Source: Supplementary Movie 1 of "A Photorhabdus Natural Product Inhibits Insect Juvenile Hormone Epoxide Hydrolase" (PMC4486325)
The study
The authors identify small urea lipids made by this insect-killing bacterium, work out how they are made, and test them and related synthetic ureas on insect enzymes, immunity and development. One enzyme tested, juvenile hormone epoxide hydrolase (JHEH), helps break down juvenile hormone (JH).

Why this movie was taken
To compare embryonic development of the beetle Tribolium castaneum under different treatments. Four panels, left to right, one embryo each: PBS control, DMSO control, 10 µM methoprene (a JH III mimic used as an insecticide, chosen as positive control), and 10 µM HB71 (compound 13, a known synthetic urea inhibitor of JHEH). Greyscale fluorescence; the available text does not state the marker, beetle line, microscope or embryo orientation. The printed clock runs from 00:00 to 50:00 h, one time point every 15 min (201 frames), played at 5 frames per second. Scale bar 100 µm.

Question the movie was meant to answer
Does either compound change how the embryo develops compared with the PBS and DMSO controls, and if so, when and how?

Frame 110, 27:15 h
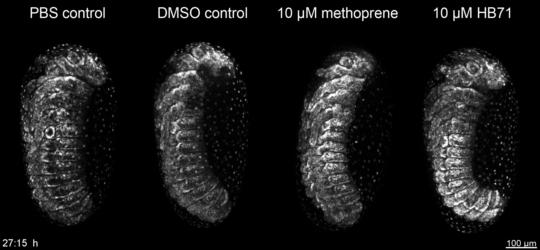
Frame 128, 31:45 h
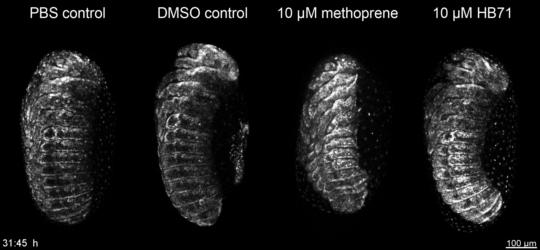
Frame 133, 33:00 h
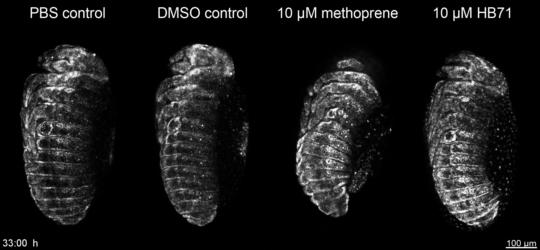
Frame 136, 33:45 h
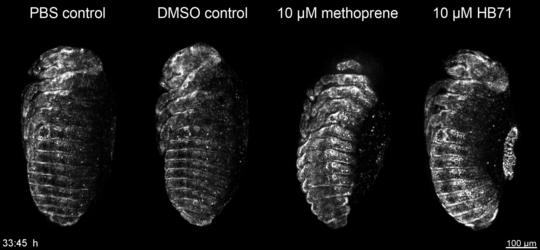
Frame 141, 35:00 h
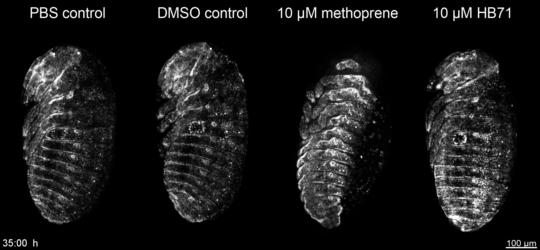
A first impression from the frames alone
The flank edge pulls taut and straight, then turns jagged, before membrane withdrawal is visible. Seen: the methoprene flank edge bordering the yolk sharpens from 28:30, is a thin bright line by 30:00 and is almost straight from prothorax to abdomen at 31:15. Oblique creases fill the thorax. By 31:45 the anterior edge is jagged with a pointed flap, although clear withdrawal starts only at about 32:15. The HB71 and DMSO flank edges stay curved and softer. Inference: the embryo-amnion boundary may carry unusually high lengthwise tension that partly relaxes or tears before the visible opening. This would place the methoprene defect before rupture and could explain the shortening of the body. Alternatives: the edge is seen more tangentially as the body tilts, or a hidden tear had already begun.

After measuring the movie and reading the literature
Methoprene-treated beetle embryo shortens before its membranes open
In the one insecticide-treated beetle embryo shown, the embryo and its enclosing membranes shorten from both ends by about 12% over roughly two hours before the membranes visibly open, against 1 to 4% in the three other embryos, so the straightened flank edge is better read as part of a whole-body squeeze than as an over-stretched edge.

Limits first: one embryo per treatment, no membrane or force data, 15 min sampling and no second movie. Whether the sac is closed on the hidden side, and what drives the movement, cannot be tested here. Direct tracking of serosal nuclei was inconclusive.

Before dorsal closure the Tribolium embryo lies inside a sac of amnion and serosa, which opens near the head and is pulled back over the yolk. The first reader saw the methoprene embryo's flank edge become straight, then jagged, before withdrawal, and proposed excessive lengthwise tension there.

The straightening is real: curvature falls by about half between frames 119 and 124, and opening is first seen at frame 130, 32:15. It is not distinctive. The PBS edge is as straight overall and the DMSO edge as smooth, brightness is rescaled per panel, and the jagged step is about one pixel, within control roughness.

A larger change was missed. From 30:00 the outline, serosal nuclei included, draws in from both poles, from 183.8 +/- 0.6 px to 161 px at frame 129, a 12% loss, and flank tissue compresses to 0.917 along the axis. Length recovers to 175-178 px as the membrane clears the abdomen, but not to baseline. The other three embryos lose 3.6% (PBS, one frame, head end only), 3.6% (HB71, both ends) and about 1% (DMSO) just before opening. So 2 of 3 show a small dip, and methoprene a deeper, longer one in 1 of 1.

The best account is that a sac not yet open is contracting and squeezing the embryo. Serosal nuclei still surround the abdomen and cover the yolk at frame 129. The process is precedented: with rupture blocked by Tc-zen2 RNAi the serosa still contracts, and partial failure leaves a squeezing belt; transient obstruction gives milder closure defects. Against this, hull area falls 9%, so tilt or volume loss is not excluded by shape, and a hidden early tear remains possible. I withdraw an earlier claim that area is preserved. The reader is probably right that the abnormality precedes visible opening; a tension specific to the flank edge is not shown.

The source paper reports the end result: 0 of 48 methoprene embryos complete at each dose, with failed closure and a sigmoid shape. Figure S7B's first methoprene image shows the shortened embryo without comment. The nearest opened paper is Hilbrant et al. 2016 (PMC4786423); what is left as new is the measured shortening before opening in one JH-mimic-treated embryo. JH mimics disturb katatrepsis and yolk enclosure in the firebrat.

Decisive test: 1 min time-lapse of serosa and amnion reporters in many methoprene and solvent embryos, timing contraction against first opening, and cutting the sac early to see whether the embryo re-lengthens.

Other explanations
1. Raised lengthwise tension at the embryo-amnion boundary (first reader): for, the edge straightens; against, straightness is not unique, the whole flank shortens 8% and both poles of the outline move in. An actively contracting edge is not excluded. About 10% as the main cause.
2. Tear already open on the hidden side by 30:00, with snagged withdrawal doing the squeezing: for, opening site not in view, 15 min sampling; against, nuclei still surround the abdomen and cover the yolk at frame 129. Overlaps with the leading account. About 17%.
3. Tilt or roll: for, edge slope changes, the thorax turns abruptly at 130-131, and hull area falls about in step with length; against, a 12% shortening needs about 29 degrees, the poles move unequally (7 and 16 px) and the lower pole jumps back to 228 px at frame 134 as the abdomen clears. About 12%.
4. Water loss or collapse: for, hull area falls and length never fully returns; against, most of the length returns within about 1.5 h of opening. About 6%.
5. Display artefact: constant-mean rescaling affects apparent crispness, not the moving outline.

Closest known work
NEAREST: PMC4786423 (Hilbrant et al. 2016; opened). Same: in Tribolium, serosa contraction over an unopened sac confining the embryo (Tc-zen2 RNAi), and belts that squeeze it. Differs: RNAi, no JH mimic, no axial-length time course in the passages read. Left as new: a shortening before visible opening in one methoprene embryo, with a measured time course.
PMC7536231 (opened): transient membrane obstruction gives mild dorsal-closure defects after Tc-zen2 RNAi; no hormone.
PMC3828757 (Panfilio et al. 2013; opened): wild-type and Tc-zen1 RNAi dorsal closure; no organised leading edge, F-actin cables beside the cardioblast row.
PMC10994664 (Truman et al. 2024; opened): JH mimic blocks katatrepsis or leaves yolk outside in the firebrat; different insect.
PMC11274815 (opened): no match to the words searched.
PMC4486325 (source; opened): end defect only.

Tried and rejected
Withdrawn on rechecking: my argument that silhouette area is preserved. It counted bright pixels; convex-hull area falls 9% in methoprene, and also falls before opening in HB71 (14875 at frame 119 to 13795 at 133) and PBS (15302 to 14539, frames 127-128). Withdrawn: earlier HB71 lengths, clipped by the crop. Hull values for PBS and HB71 in a check include clock and scale-bar pixels and were not used.
Rejected or too noisy: cross-panel brightness; edge sharpness and jaggedness as methoprene-specific. Inconclusive: serosal nuclear tracking and spacing (methoprene block correlations 0.44-0.62, spacing unchanged). Edge segmentation fails around DMSO opening (frames 123-126) and HB71 opening (134-135), and those points were not used. Literature searches found no JH-mimic report of a pre-opening squeeze; only open papers are covered.

